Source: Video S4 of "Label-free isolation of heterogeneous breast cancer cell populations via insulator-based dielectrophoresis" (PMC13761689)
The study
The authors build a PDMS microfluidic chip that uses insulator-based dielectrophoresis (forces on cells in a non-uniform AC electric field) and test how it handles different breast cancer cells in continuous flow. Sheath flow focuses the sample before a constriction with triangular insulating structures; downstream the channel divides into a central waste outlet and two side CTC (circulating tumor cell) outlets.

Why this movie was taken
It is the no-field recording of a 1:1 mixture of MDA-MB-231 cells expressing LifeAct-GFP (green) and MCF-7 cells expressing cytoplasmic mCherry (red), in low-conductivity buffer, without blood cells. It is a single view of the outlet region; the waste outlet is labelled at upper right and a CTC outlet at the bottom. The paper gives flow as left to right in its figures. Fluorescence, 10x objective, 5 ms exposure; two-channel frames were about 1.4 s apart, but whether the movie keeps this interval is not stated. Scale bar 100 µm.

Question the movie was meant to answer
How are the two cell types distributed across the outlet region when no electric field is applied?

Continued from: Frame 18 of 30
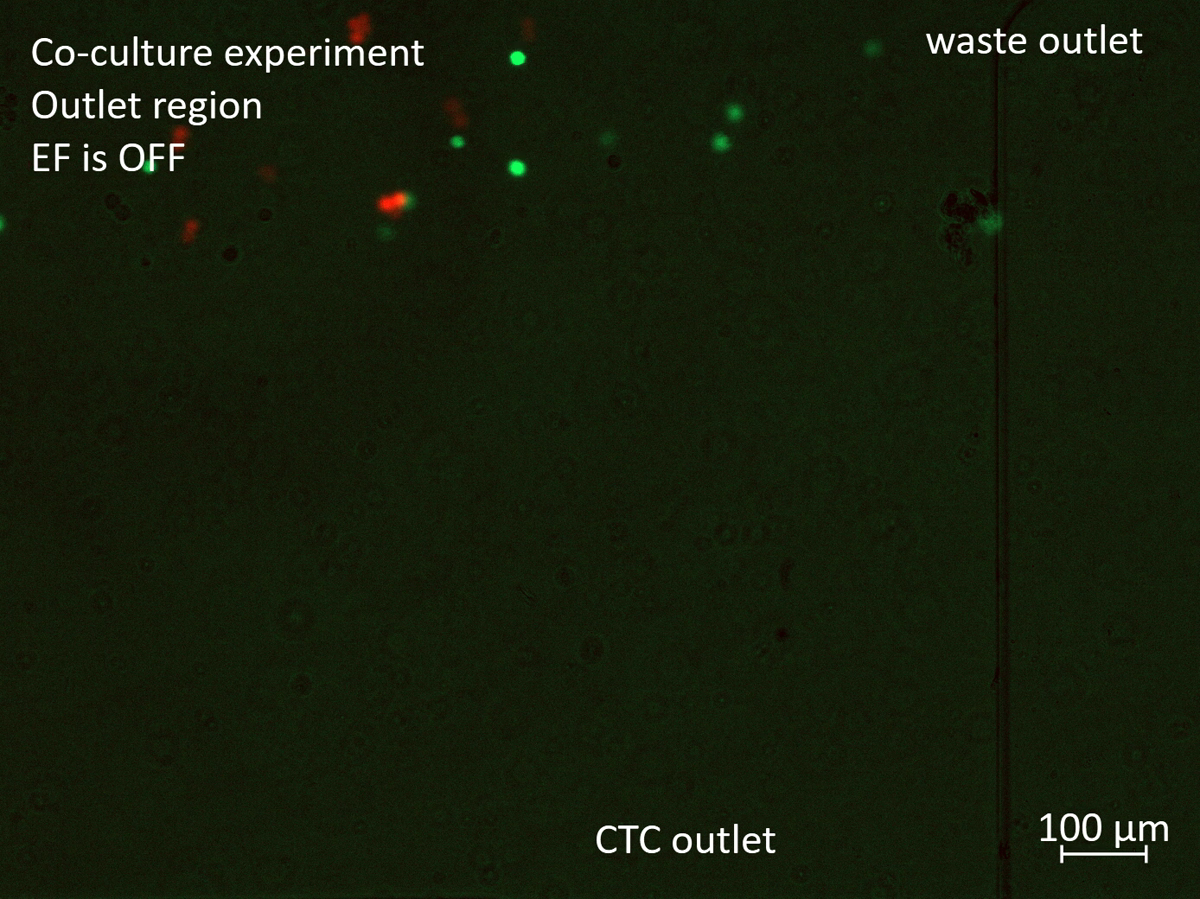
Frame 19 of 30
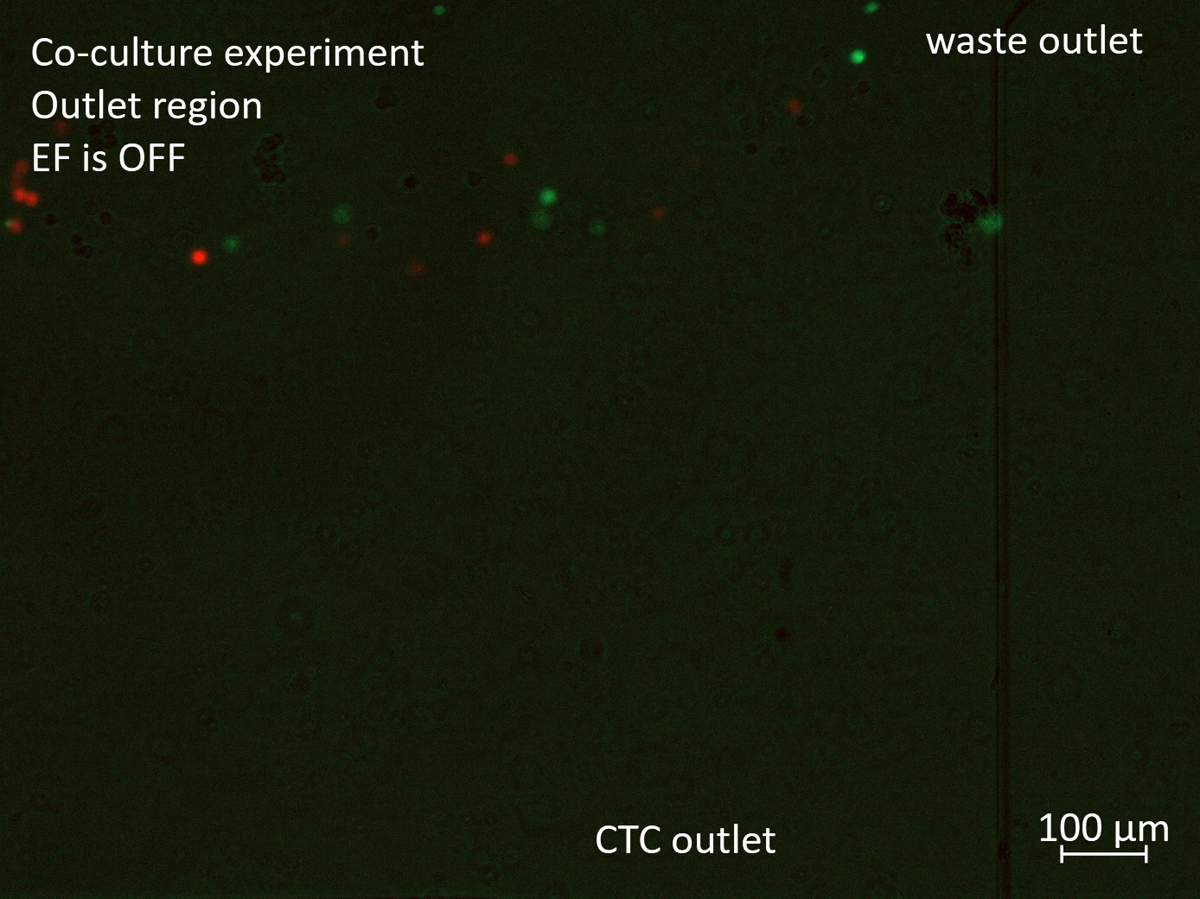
Flow brings in another complete batch, and this one shows that many MCF-7 cells also travel alone: most mCherry signals along the middle of the band are now single and round, mixed with LifeAct-GFP MDA-MB-231 cells. Singles of both lines lie along the band's CTC-side edge, and both appear closer to the waste entrance downstream, consistent with shared streamlines. No clear fluorescent cell strays toward the CTC outlet.

The bright lobed mCherry group has gone, its exit unseen. Another, a short bent chain of MCF-7 cells, is just entering upstream. A small GFP signal touches one nearby mCherry cell, but as the reporters are recorded at different moments this does not show contact between the lines.

A dark aggregate of several round bodies, about 60 µm long, also travels in the band without matching fluorescence. Lacking LifeAct-GFP in the very exposure that shows it, it is probably an MCF-7 clump whose mCherry was recorded elsewhere. The trapped GFP cell is unchanged.

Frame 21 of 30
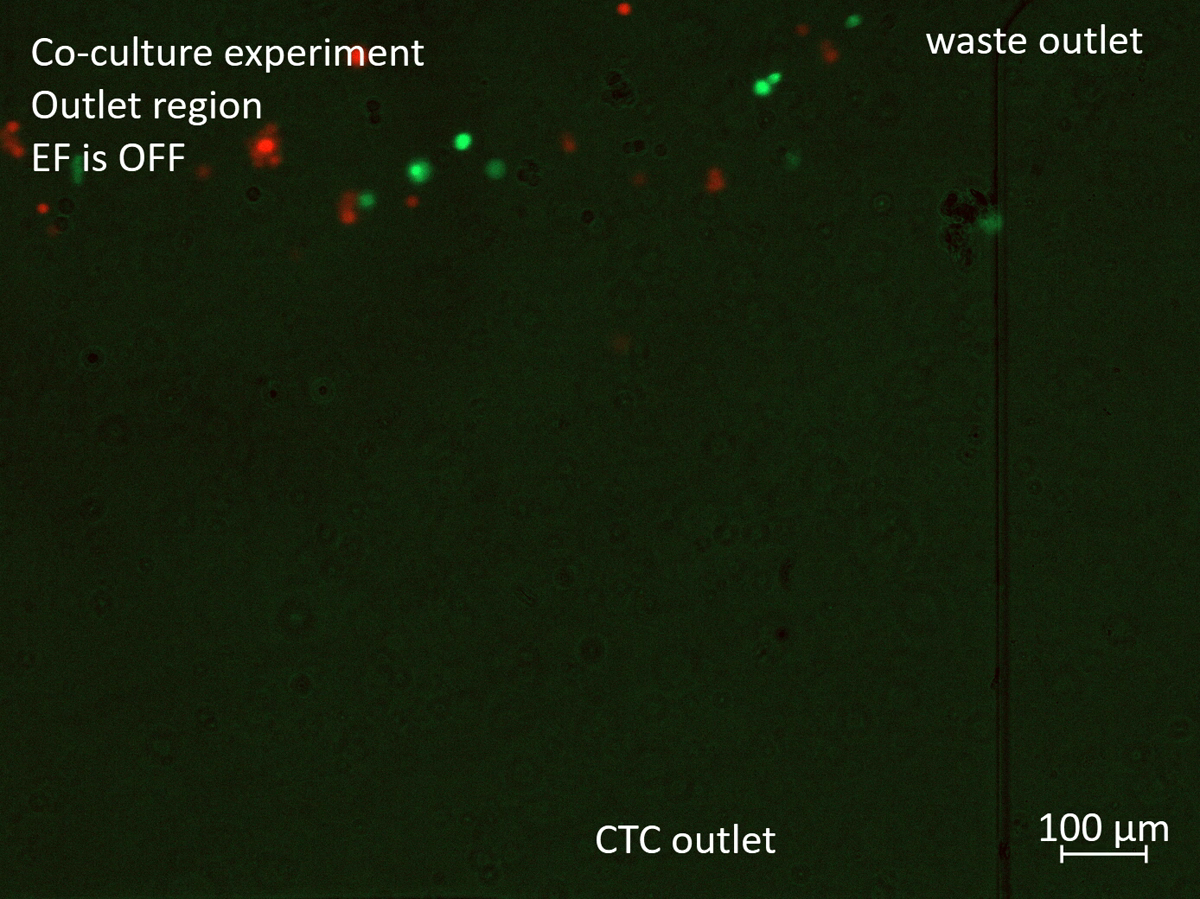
The upstream half of the band nearly empties of fluorescent cells, though dark groups still pass, and then refills with a batch rich in aggregates, without sorting. During the lull, an MCF-7 signal at the waste entrance is elongated along its path. A single MCF-7 cell just upstream stays round in the same exposure, so an elongated cluster is likelier than motion blur. One LifeAct-GFP body there consists of three lobes about 8-9 µm across, smaller than whole cells, suggesting one blebbing or fragmenting MDA-MB-231 cell.

MCF-7 now supplies the largest aggregate, roughly 35-50 µm across, with one bright core and several dimmer lobes that differ in mCherry level or depth. It remains in the band, as do smaller lobed groups. A LifeAct-GFP pair of unequal sizes near the waste entrance could be two MDA-MB-231 cells or one with a large bleb. Another GFP cell appears to abut a lobed MCF-7 group, but the reporters come from different moments.

One faint MCF-7 cell strays nearly 200 µm beyond the band, and several dark or ringed bodies lie at similar offsets upstream, one with faint GFP, all still far from the CTC outlet. The trapped GFP cell is unchanged.

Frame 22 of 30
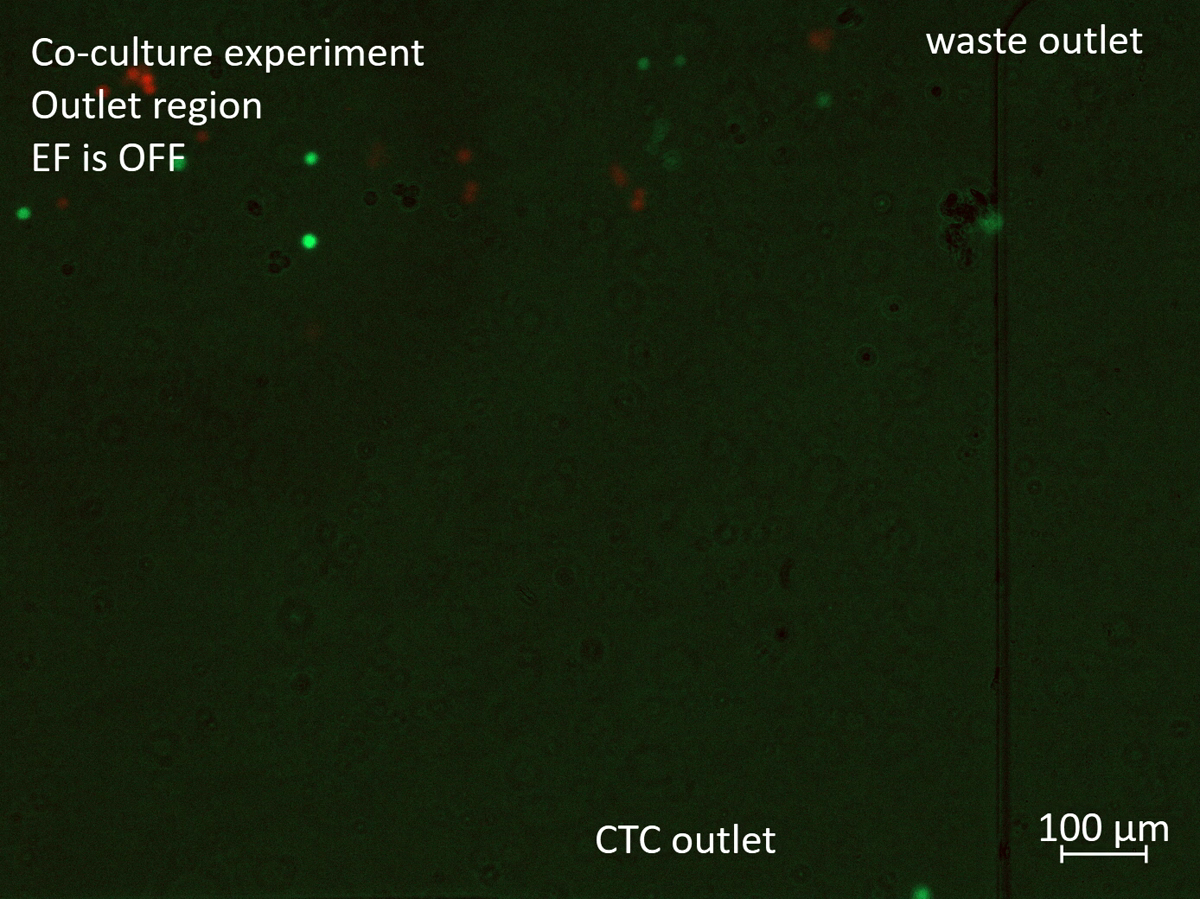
A LifeAct-GFP MDA-MB-231 cell now lies on the CTC outlet side, close to the outlet wall and about 750 µm beyond the band's edge, much farther out than any earlier stray. With the field off, dielectrophoresis cannot be holding or moving it there. It may have ridden an outer streamline after escaping sheath focusing, or come loose from a wall upstream. Its path is unseen and it was absent one frame earlier, so it appears to have arrived with the flow; later frames can show whether it is passing or stuck. A single cell shows a small background leak, not a preference of this line.

Almost everything else still follows the waste-side band. The large MCF-7 aggregate has given way to a sparser batch in which bright MDA-MB-231 cells are single and round, while several MCF-7 signals are paired or lobed. Dark groups of three or four bodies recur, and one very faint MCF-7 cell strays roughly 100 µm beyond the band. Two ringed, defocused bodies lie farther out toward the outlet wall, roughly 200 µm beyond the band. The trapped GFP cell is unchanged.

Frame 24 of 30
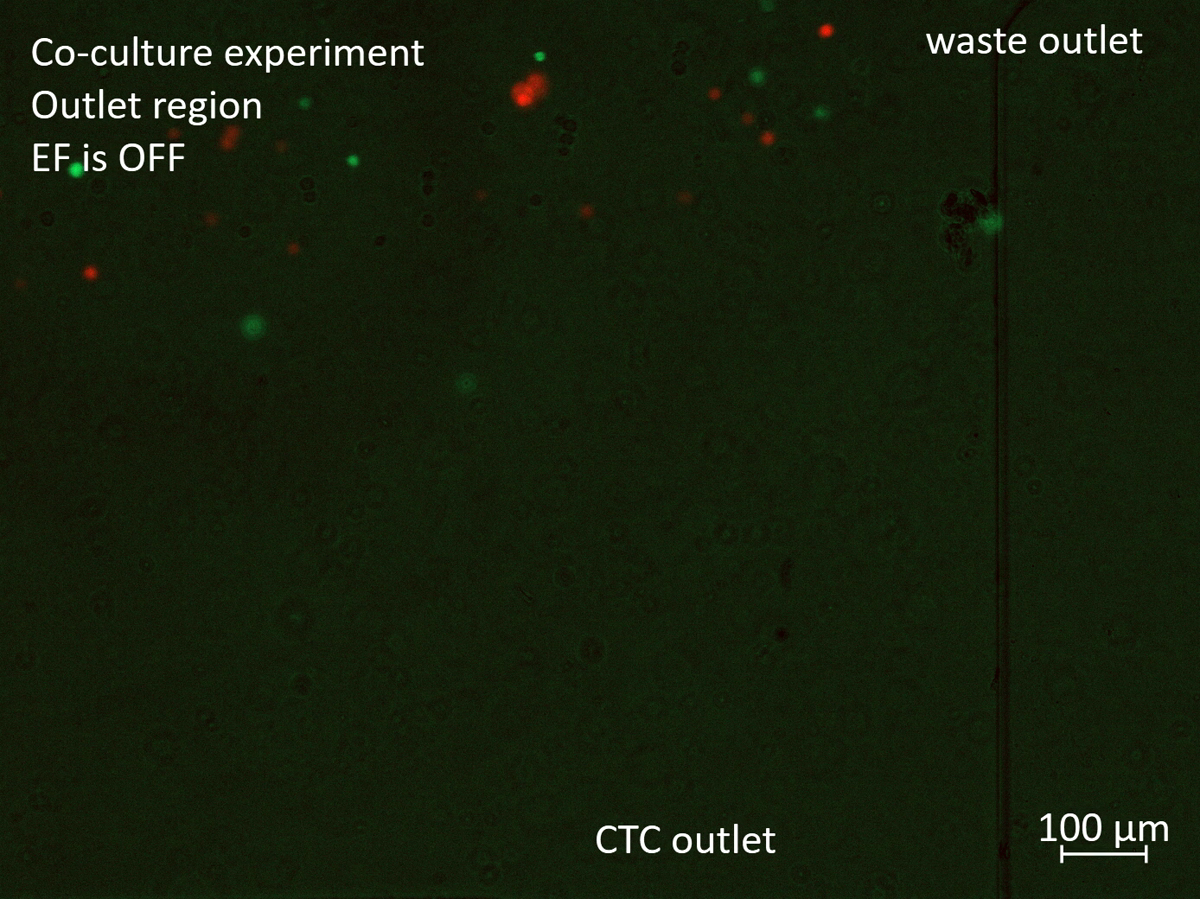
Flow has carried away the LifeAct-GFP MDA-MB-231 cell seen on the CTC outlet side: its position is empty in the next frame and stays so. It was therefore most likely a rare leak in transit rather than a stuck cell, and no other fluorescent cell follows it there.

Fluorescent cells thin out for one frame, though groups of dark bodies, probably MCF-7, keep crossing the band, and then a fuller mixture of both lines returns. During the lull, a very bright mCherry body about 40 µm long travels on the waste side and is gone by the current frame. A small lobe projects from it, so it is probably a compact MCF-7 cluster, though saturation would hide other lobes and a giant cell is possible. A clearly lobed MCF-7 cluster now follows mid-band, again without visible diversion.

Two MDA-MB-231 cells stray roughly 90 and 200 µm beyond the band's edge. Their faint, ringed, defocused look strengthens the idea that loosely focused cells travel at other depths, perhaps near the floor or ceiling. The trapped GFP cell is unchanged.

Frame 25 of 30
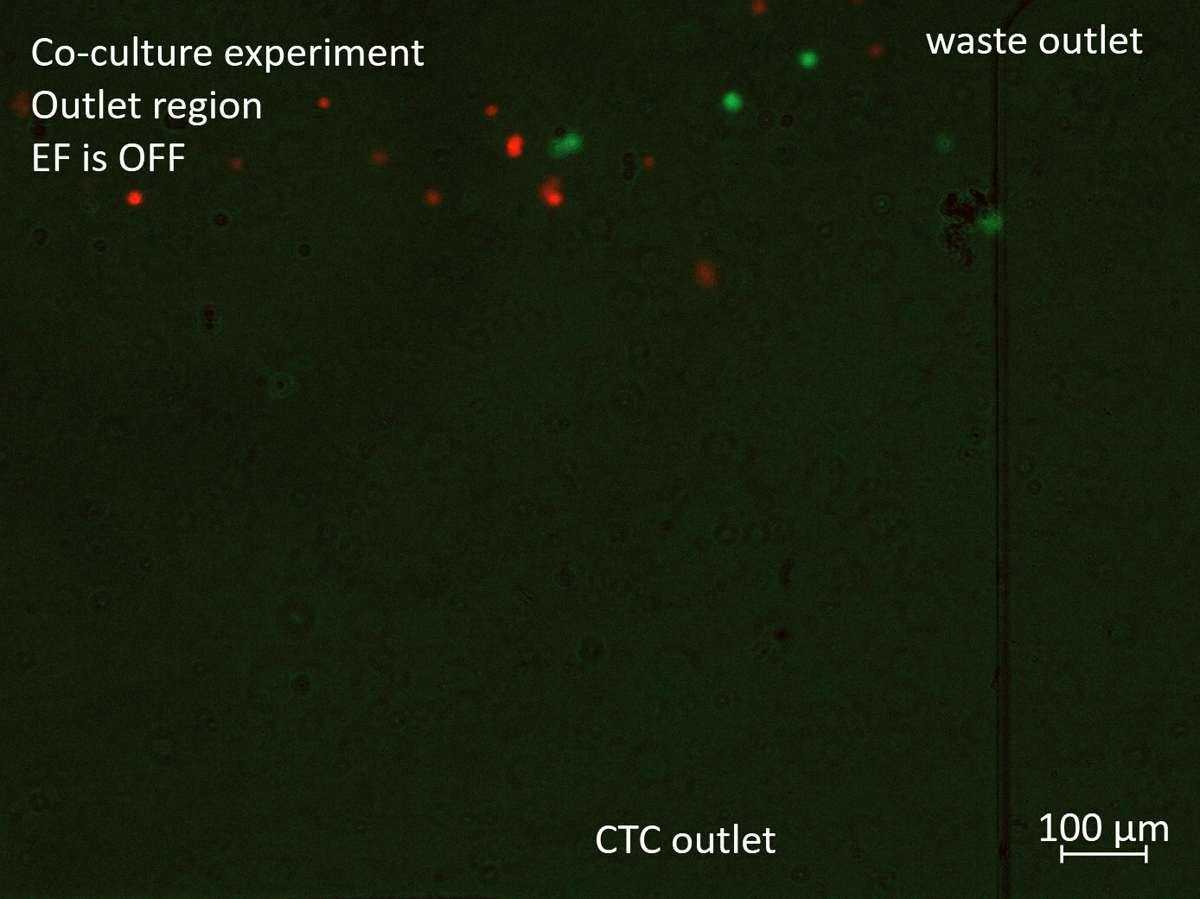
Flow swaps in a new batch that shows more MCF-7 than MDA-MB-231, and most cells of both lines still travel in the waste-side band. The two stray LifeAct-GFP cells have left by unseen paths, and the CTC outlet stays empty of fluorescent cells, so the earlier leak still looks rare.

Aggregation shows in both lines at once. Two neighbouring mCherry groups have two or more lobes, one with a bright cell beside dimmer ones, so expression or depth differs within a cluster. Near them, an elongated, uneven LifeAct-GFP body about 30-45 µm long is probably an MDA-MB-231 doublet or small clump, although a deformed or blebbing cell is possible. A dark round body without GFP touches it in the same exposure. It could be an MCF-7 cell, which makes this a fairer candidate for contact between the lines than any mCherry overlap, though two depths could still coincide.

One blurred, oval mCherry body, probably an MCF-7 cell or doublet, strays roughly 100 µm toward the CTC side, and a faint, ringed LifeAct-GFP cell strays about 150 µm farther upstream. Another faint LifeAct-GFP cell lies near the outlet wall on the waste side of the trapped one, which is unchanged.

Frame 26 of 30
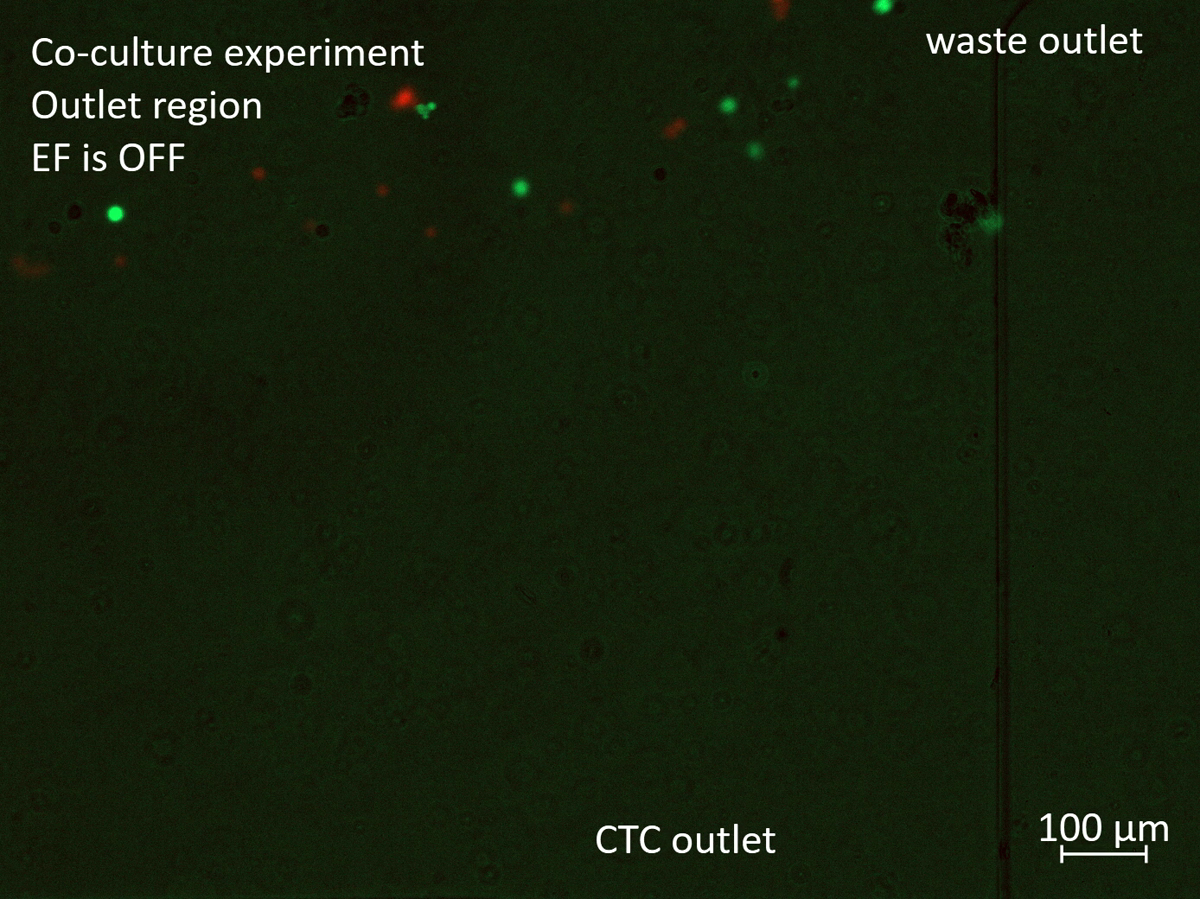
Flow replaces the batch again, now with bright MDA-MB-231 singles and mostly dim MCF-7 cells, and nearly all stay in the waste-side band. The stray MCF-7 body and the faint LifeAct-GFP cells of the previous frame have gone by unseen paths. One new faint, ringed LifeAct-GFP cell lies roughly 230 µm beyond the band's edge, and nothing fluorescent lies at the CTC outlet, so straying stays at a low level.

One LifeAct-GFP body consists of at least three small lobes, each about 6-12 µm across, where nearby single MDA-MB-231 cells measure about 15-17 µm. Such small lobes suggest one cell blebbing or fragmenting, perhaps from apoptosis or handling stress in low-conductivity buffer, rather than a clump of whole cells. It resembles the lobed body of a few frames earlier. A bright, elongated mCherry body, probably an MCF-7 doublet, appears next to it, but the two reporters are recorded at different moments, so they need not have been together.

A faint, curved mCherry body about 40 µm long enters upstream along the band's CTC-side edge; it could be a short MCF-7 chain or deformed debris. The trapped GFP cell is unchanged.

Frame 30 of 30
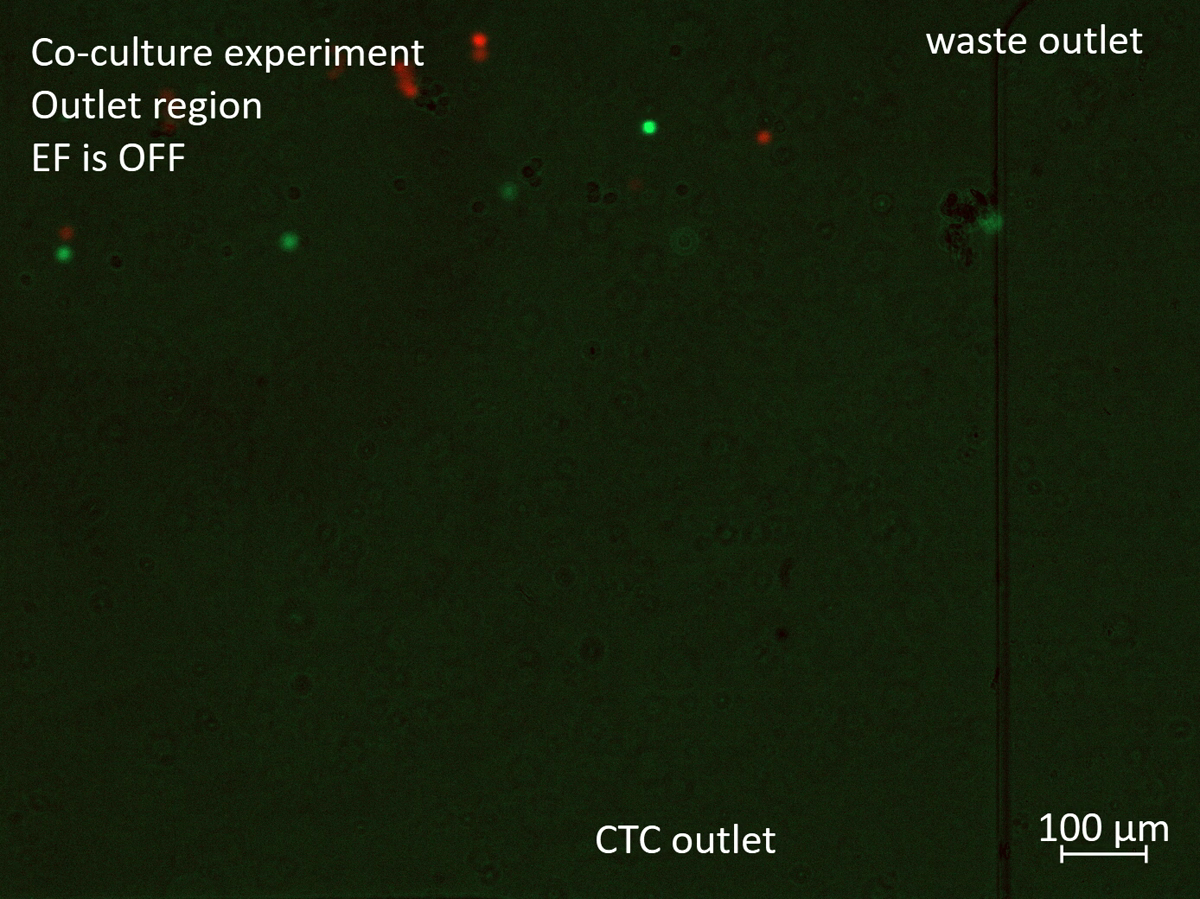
Flow carries several more batches through the waste-side band, and neither line is sorted up to the end of the recording. MCF-7 dominates one batch, with several single mCherry cells and only one clear free LifeAct-GFP cell, before a mixture returns. Over the whole recording MDA-MB-231 falls from about half of the fluorescent signals to about a third, a slow drift in what arrives that leaves the cells' positions unchanged. The last batch carries single, round MDA-MB-231 cells with an MCF-7 pair and an elongated mCherry cluster about 45 µm long. One GFP and one mCherry cell lie almost touching upstream, but in different exposures.

One LifeAct-GFP cell came within about 100 µm of the outlet wall, slightly to the CTC side of the trapped cell, with a fainter one on its other side. Both were gone one frame later. Their exits are unseen, but passing close evidently does not guarantee capture.

No fluorescent cell reappears at the CTC outlet. Hydrodynamic focusing therefore probably sends both lines predominantly to waste, with rare leakage. Any field effect should be judged against that baseline, although unseen paths and two exposures at different moments prevent a precise leak rate.

